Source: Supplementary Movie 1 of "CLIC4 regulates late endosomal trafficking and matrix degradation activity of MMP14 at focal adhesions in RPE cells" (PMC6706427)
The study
The authors use ARPE19 cells, a human retinal pigment epithelium line, to study how cells degrade the matrix beneath them, and test what the protein CLIC4 and the membrane-bound matrix protease MMP14 do in it.

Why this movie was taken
It is part of the work on where CLIC4 is found inside living cells. ARPE19 cells were transiently transfected with CLIC4 fused to mCherry and fed fluorescein (FITC)-dextran in the medium, then washed and kept without dextran before imaging, so that the internalised dextran marks late endosomes. The text gives 24 h of feeding and a 6 h chase; the movie legend says overnight and 3 h. No drug or knockdown is mentioned. Three stacked panels show the same field: top, mCherry-CLIC4 (grey); middle, dextran (grey); bottom, merge with CLIC4 red and dextran green. The printed clock runs from 00:00 to 02:00, probably min:s, over 31 frames (about 4 s apart if so). Scale bar 10 µm.

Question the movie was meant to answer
Where is CLIC4 in a living cell relative to the dextran-loaded compartments, and how does each signal behave over time?

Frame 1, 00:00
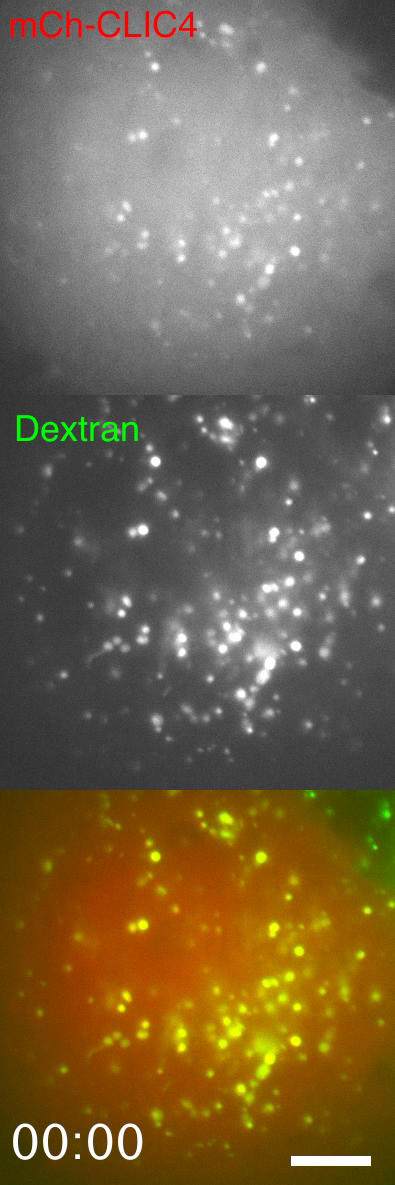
This retinal pigment epithelial cell has taken up dextran from the medium by fluid-phase endocytosis. After the chase, the tracer should have left early endosomes and collected in late endosomes, probably with some lysosomes, since the two exchange content. These organelles normally travel along microtubules on dynein and kinesin, gather near the nucleus, and touch, fuse and send out tubules. They can also carry MMP14 back toward the surface, which is why CLIC4's presence on them matters for matrix degradation. CLIC4 is a mostly soluble protein that can associate with membranes, and the movie asks whether its endosomal pool stays with the dextran as the organelles move.

At the start, CLIC4 exists in two pools: a strong diffuse one, mainly cytosolic and possibly nuclear, and discrete puncta. Most bright CLIC4 puncta coincide with dextran-filled organelles, roughly a micrometre across and densest in a cluster probably beside the nucleus, where some touch. Many dimmer dextran organelles show little CLIC4 above the haze. Dextran spots in the CLIC4-poor corner, probably a neighbouring untransfected cell, lack matching puncta, which argues against simple bleed-through. The overlap cannot separate CLIC4 on the membrane from mCherry surviving inside the lumen, and FITC dims in acid, so the most acidic compartments may be under-represented.

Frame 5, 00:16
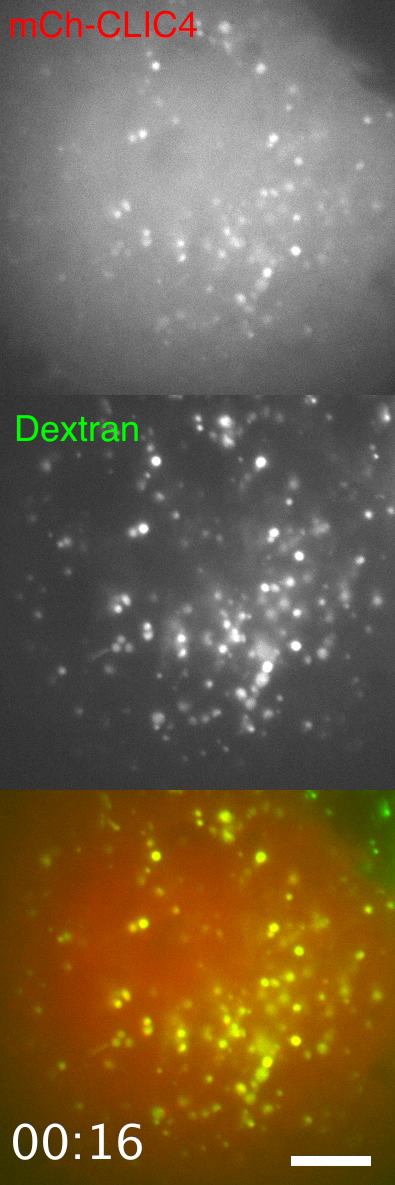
Most late endosomes stay close to where they were over these 16 seconds, but one CLIC4-positive organelle makes a fast run and takes its CLIC4 with it. At the cell's left side, well away from the perinuclear cluster, two overlapping endosomes come apart by 00:12 as one moves about 2 µm outward in roughly 4 seconds; its partner follows by about 1 µm at 00:16 and the two touch again. A CLIC4 punctum makes the same journey. That speed suits a microtubule motor rather than drift, though neither tracks nor motors are labelled.

Elsewhere the dextran-filled organelles mostly jiggle by less than about their own width. In one pair beside the cluster the two organelles swing into line and their paired CLIC4 puncta turn the same way, a neighbouring trio draws closer together, and a tight central group rearranges. Crowding, tethering and opposing motors could all produce such confined motion, and overlap in depth could mimic fusion or fission.

The trio's outermost endosome carries a thin dextran-filled process about 3 µm long, probably a membrane tubule. Its far end stays nearly in place while the parent moves inward, as if the tip were anchored. CLIC4 is carried by the organelles, although cytosolic CLIC4 could still be swapping on and off their membranes. Both signals fade slightly across the field, probably from bleaching.

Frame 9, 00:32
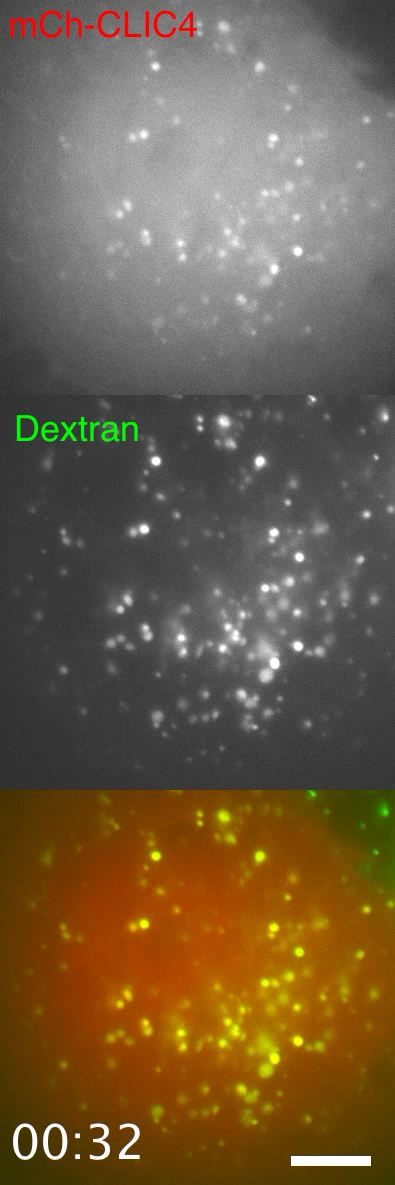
The brightest late endosome at the edge of the perinuclear cluster keeps its CLIC4 as it travels about 1 µm, mostly over 12 seconds, then slows. Its larger, dimmer neighbour moves partway with it, and a gap opens to the chain of organelles they had adjoined. Tethering or a shared microtubule track could explain this joint movement, though the movie labels neither. The CLIC4 punctum makes the same shift, strengthening the case for carriage on the organelle, although protein exchange remains possible.

The tubule on the outermost endosome of the left-hand trio is probably drawn back in. It is still clear at 00:24 but about 1 µm shorter, is a stub at 00:28 and is gone by 00:32, while its parent moves about 0.7 µm outward, toward where the tip had been. The parent stays sharp throughout, which favours retraction over loss of focus. Each member of the trio has a dim CLIC4 punctum of its own that shifts with its dextran.

Left of the central group, a dim dextran organelle elongates and then appears as two bodies. This could be tubulation and fission, or two overlapping endosomes separating. Most other endosomes still only jiggle, and the diffuse CLIC4 pool persists.

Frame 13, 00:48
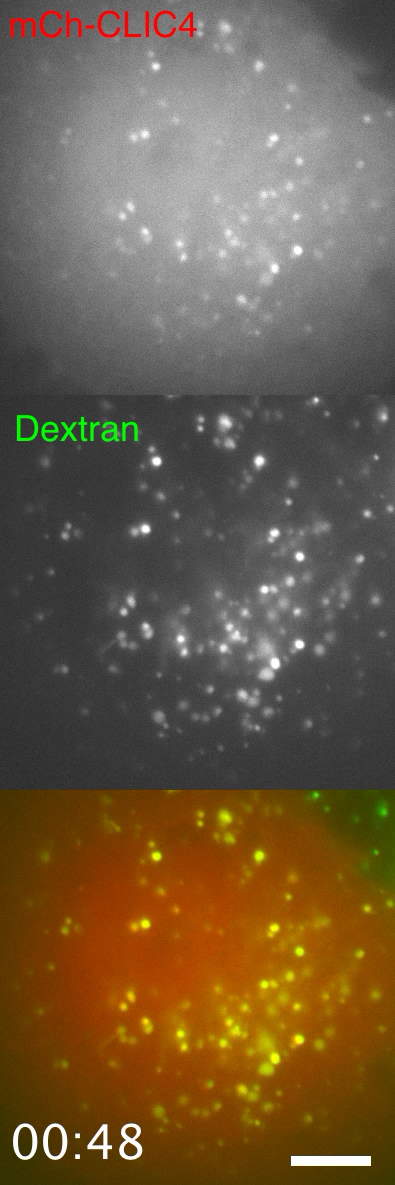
The outermost late endosome of the left-hand trio sends out a membrane tubule again, from about the place where its earlier one had retracted. A thin dextran-filled process reappears by 00:40 and reaches about 3 µm by 00:48. It lengthens chiefly because the parent moves about 1.4 µm inward, bunching with its two neighbours, while the far end stays nearly fixed. A tip held by a motor or a microtubule, with the body pulled the other way, would draw out membrane like this within seconds; in other cells late endosomes and lysosomes project such tubules along microtubules using a lysosomal kinesin [PMC10203878]. The dim CLIC4 of the three bodies moves with them, but along the thin process it barely rises above the cytosolic haze, so its presence there is undecided.

To the right of the cluster, a small dextran organelle leaves a dimmer endosome, closes the gap to a bright CLIC4-positive one by 00:36–00:40 and by 00:48 has slipped round its near side. This is contact, perhaps docking, without clear fusion. The pair that travelled earlier has now stalled, and bright organelles keep their CLIC4, consistent with stable association.

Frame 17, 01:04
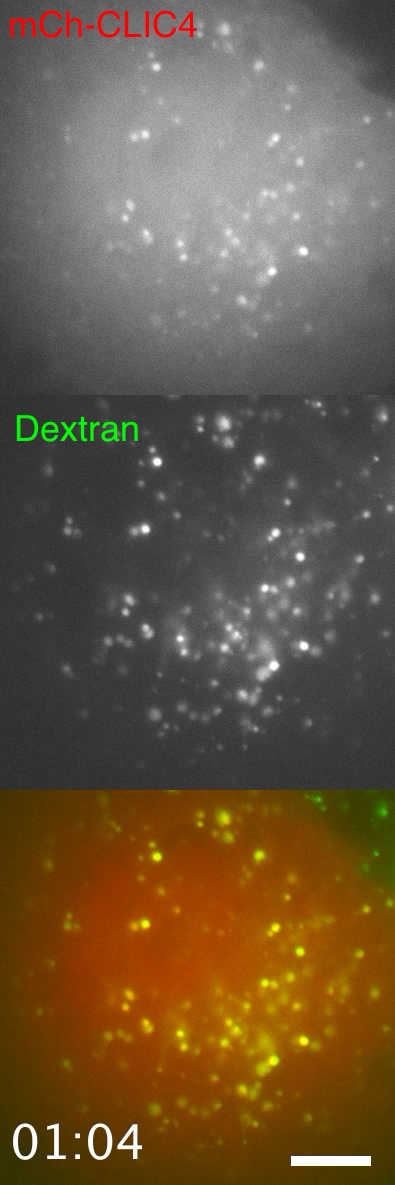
The tubule-bearing late endosome moves back outward toward its tubule's far end, and the tubule stays on. Between 00:52 and 01:04 the parent separates from its two neighbours and travels almost 2 µm, fastest at first, while the dextran-filled process swings round with it and is still about 3 µm long. Because the process does not shorten as the body advances, simple recoil of membrane into the body does not explain the move; a motor on the body, or tension through an anchored tubule that has since been pulled further out, could. The parent's own CLIC4 punctum, dim but distinct, makes the same excursion.

A small dextran-filled bead brightens at the tubule's tip by 01:00 and lies just beside it at 01:04. It may be a carrier pinching off the tip, although a small endosome passing by would look similar.

Right of the cluster, a bright CLIC4-positive endosome drifts about 0.6 µm toward a dimmer neighbour, which also approaches, until they lie side by side without clear fusion. Its CLIC4 punctum moves with it. Elsewhere organelles mostly jiggle, and bright ones keep their CLIC4.

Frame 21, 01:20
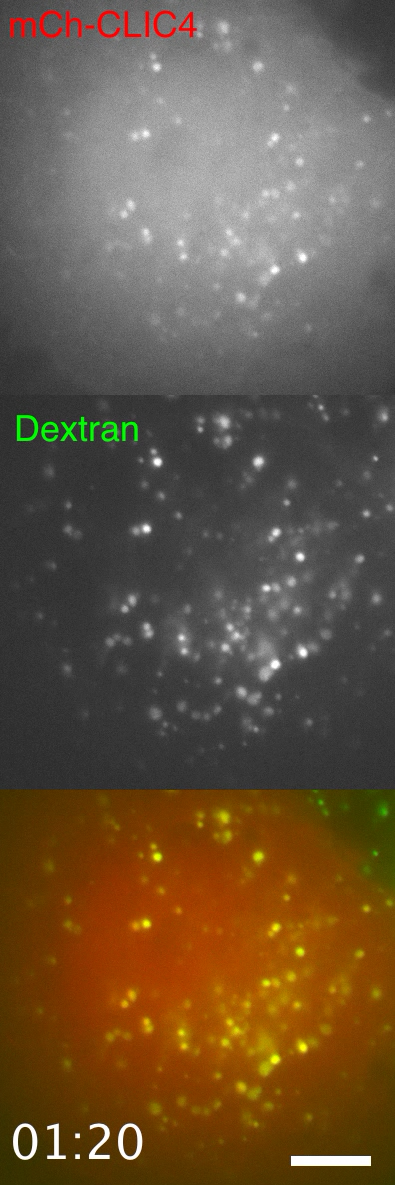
A CLIC4-positive late endosome breaks contact with its partner at the cell's left side and runs about 2 µm away, carrying its CLIC4. The two had been touching until 01:08; one then moves steadily at roughly 0.17 µm per second to 01:20, while the partner stays behind with a CLIC4 punctum of its own. Contact between these organelles is therefore reversible, and the run again shows carriage on or in the organelle.

The bead at the tip of the left-hand tubule departs. It travels about 4 µm outward between 01:04 and 01:16, about 0.3 µm per second, then slows, while the tubule remains on its parent. A motor carrying off a pinched-off tip would probably look like this, since motors can assist scission of endosomal tubules [PMC4071412], but a passing endosome cannot be excluded. No CLIC4 is detectable on it, which is weak evidence of absence in so dim a body. The parent has nearly stopped.

Right of the cluster, the touching pair pivots: the bright CLIC4-positive member slides about 0.7 µm, mostly between 01:08 and 01:16, and its dimmer neighbour shifts the opposite way. They remain two bodies, which favours apposition or tethering over fusion. A small body against the bright endosome becomes distinct by 01:12; it is probably the one that had docked there earlier rather than a new bud.

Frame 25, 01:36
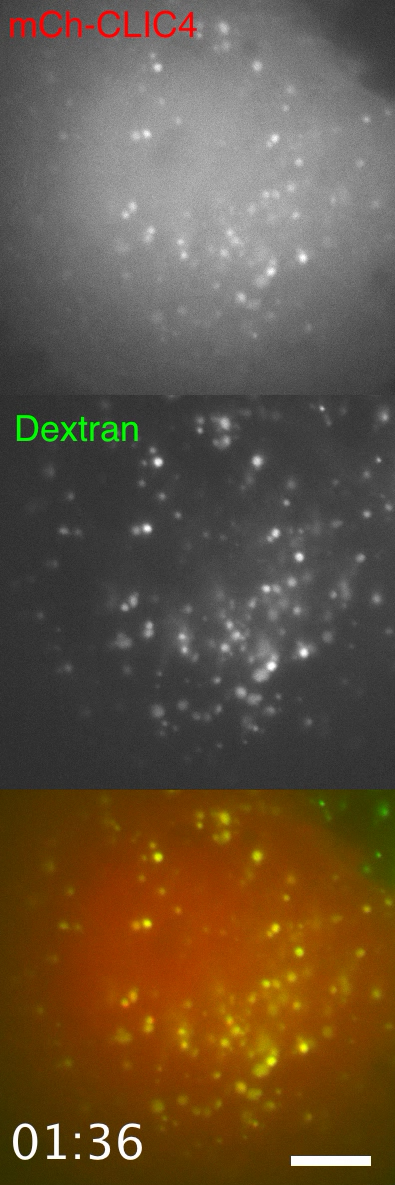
The tubule-bearing late endosome returns inward to its two neighbours as its tubule shortens. It moves about 1.3 µm between 01:20 and 01:32, the row of three bunches, and by 01:36 they form one compact clump with poorly resolved boundaries, from which the process now projects as only a faint stub. The clump keeps an irregular outline, so docking, overlap in depth or fusion are all possible. Its dim CLIC4 gathers into the same patch, again following the dextran.

Within the cluster, a small dextran organelle hops about 0.7 µm between 01:28 and 01:32, then stops, as expected of a brief motor-driven run, and its faint CLIC4 makes the same hop. Two touching CLIC4-positive endosomes rock back and forth without separating, which suggests slack tethering or alternating pulls.

The bright endosome at the cluster's edge drifts back about half a micrometre, and its CLIC4 dims by roughly a tenth. Its dextran is too bright for the display to show whether it dims equally, so movement out of focus or bleaching, the likelier causes, cannot be separated from a small loss of CLIC4.

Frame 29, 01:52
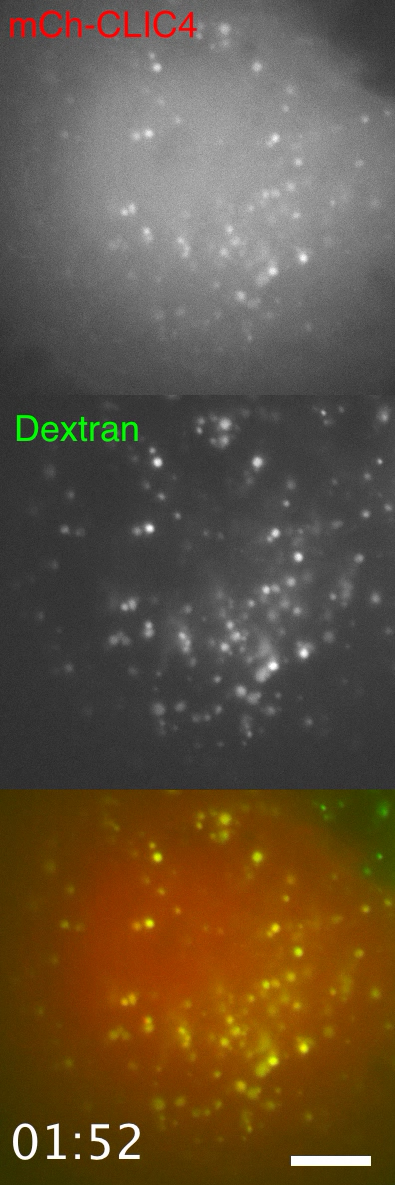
A CLIC4-positive late endosome at the left of the perinuclear cluster resolves into two bodies, and CLIC4 is present on both. Through 01:44 it is a single round organelle; at 01:48 it is elongated, and by 01:52 two parts lie about 0.8 µm apart, the nearer one almost touching the CLIC4-positive endosome above so that the three form a short chain. Their combined dextran is close to what the single body held, as division would give. Fission is possible, but two endosomes that had been stacked in depth and then slid apart would look the same. Either way, CLIC4 accompanies the dextran into both parts.

The three dim late endosomes left of the cluster separate again, so their clump was most likely contact or overlap in depth, not completed fusion. It loosens by 01:40, and from 01:44 three bodies lie in a shallow arc, about 1.6 µm between the outer two, each with dim CLIC4. Reversible tethering or brief motor pulls would probably allow this; fusion followed by rapid fission into three is less likely.

A touching pair farther left turns slightly, its CLIC4 turning with it. Elsewhere organelles mostly jiggle, with no selective CLIC4 loss.

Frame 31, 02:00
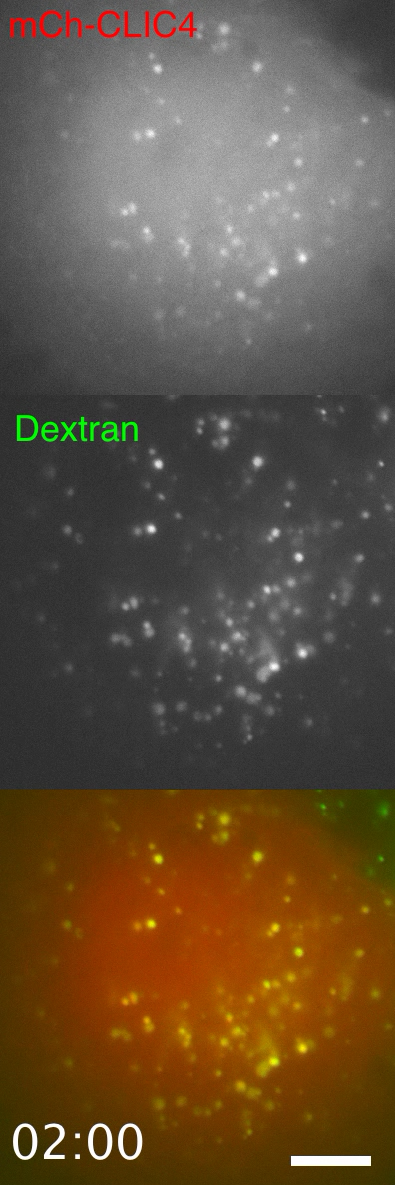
The late endosomes remain mostly confined through the last eight seconds, and the bright ones still hold their CLIC4. At the left of the perinuclear cluster, the short chain made by the endosome that had just resolved into two persists as three close bodies, each still carrying CLIC4, so the two parts neither rejoin nor move apart. A touching pair nearby tilts slightly as its upper member swings aside, without separating. Near the cell's left side, one dim dextran organelle shifts about 0.7 µm and looks elongated between 01:56 and 02:00, probably a brief motor pull, although a focus change could contribute; its CLIC4 is too faint to follow.

Over the two minutes, CLIC4 puncta have moved with their dextran through runs, pivots and contacts, while a large diffuse pool persists. This supports stable association with late endosomes. Practically every bright dextran organelle in this cell carries CLIC4, and only dim ones lack a detectable punctum, so whether a truly CLIC4-free subset exists is open. Nor can the movie show whether individual molecules exchange or sit on the membrane or in the lumen. It also does not show CLIC4 driving movement or MMP14 traffic, since neither was tested here.

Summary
Retinal pigment epithelial cells take up dextran by endocytosis and concentrate it in late endosomes, probably with some lysosomes. Here these organelles cluster, probably beside the nucleus, and CLIC4 marks most of them while a large diffuse pool persists. Most organelles only jiggle, as expected of crowding, tethering and opposing motors, but a few make short runs. At the cell's left side a CLIC4-positive endosome runs about 2 µm by 00:12, and one breaks from its partner and runs about 2 µm between 01:08 and 01:20; at the cluster's edge another travels about 1 µm between 00:16 and 00:32. Left of the cluster, the outermost of three dim endosomes carries a dextran-filled tubule from the start, loses it around 00:28, extends it again by 00:40 and keeps it until it shortens near 01:36, while moving in and out by up to 2 µm. A small bead leaves the tubule's tip at about 01:04. The three endosomes clump at 01:36 and separate by 01:44, which favours reversible contact over fusion. At 01:48 a CLIC4-positive endosome resolves into two, both with CLIC4. CLIC4 puncta follow their organelles throughout. Dextran puncta fade to about half and CLIC4 puncta to about three quarters, probably by bleaching, although acidification could also dim FITC.

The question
The movie answers partly. CLIC4 lies in a diffuse, mainly cytosolic pool and in puncta, of which about 85–95% sit on a dextran-loaded compartment, against about 4% expected by chance. Dextran organelles in the neighbouring untransfected cell lack puncta, which argues against bleed-through. Paired movement at 00:08–00:16, 00:16–00:32, 01:08–01:20 and 01:28–01:32 shows that CLIC4 travels on or in these organelles. Practically all bright dextran organelles carry CLIC4; many dim ones show none above the haze, which may be a detection limit, so association with every late endosome is not established. No selective CLIC4 loss is seen, although the brightest organelles exceed the display range and small changes there would be hidden. One cell overexpressing the fusion, without an mCherry-only control, cannot resolve membrane from lumen, molecular exchange, or any role in MMP14 traffic.

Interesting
CLIC4 relative to dextran rises about 1.4–1.5-fold in the left, middle and right of the cell alike. Faster fading of FITC probably explains this better than maturation of particular organelles; I am fairly sure of the uniform rise, less of its cause. Endogenous CLIC4 imaged with Rab7, LAMP1 and a pH-insensitive dextran would test it.

A late endosome holds a tubule about 3 µm long whose tip stays nearly fixed while the body moves, and a bead runs about 4 µm from the tip by 01:16. This could be motor-driven tubulation with scission, with moderate confidence for the tubule and low confidence for scission. Averaged over the movie, a weak CLIC4 signal lies along the tubule, so it is probably not excluded. In other cells late endosomes return MMP14 to the surface with the help of kinesin-1 [PMC10049710]. Faster imaging with labelled microtubules and MMP14, with and without CLIC4 knockdown, would test the mechanism and cargo.

Late endosomes touch, turn and separate without clear fusion (01:04–01:20, 01:36–01:44), and one appears to divide at 01:48. They may be tethered, exchanging content briefly or dividing; confidence is low because they could overlap in depth. Volumetric imaging and photoactivating content in one partner would distinguish these. CLIC4 photobleaching on single organelles would separately measure its exchange with the cytosol.

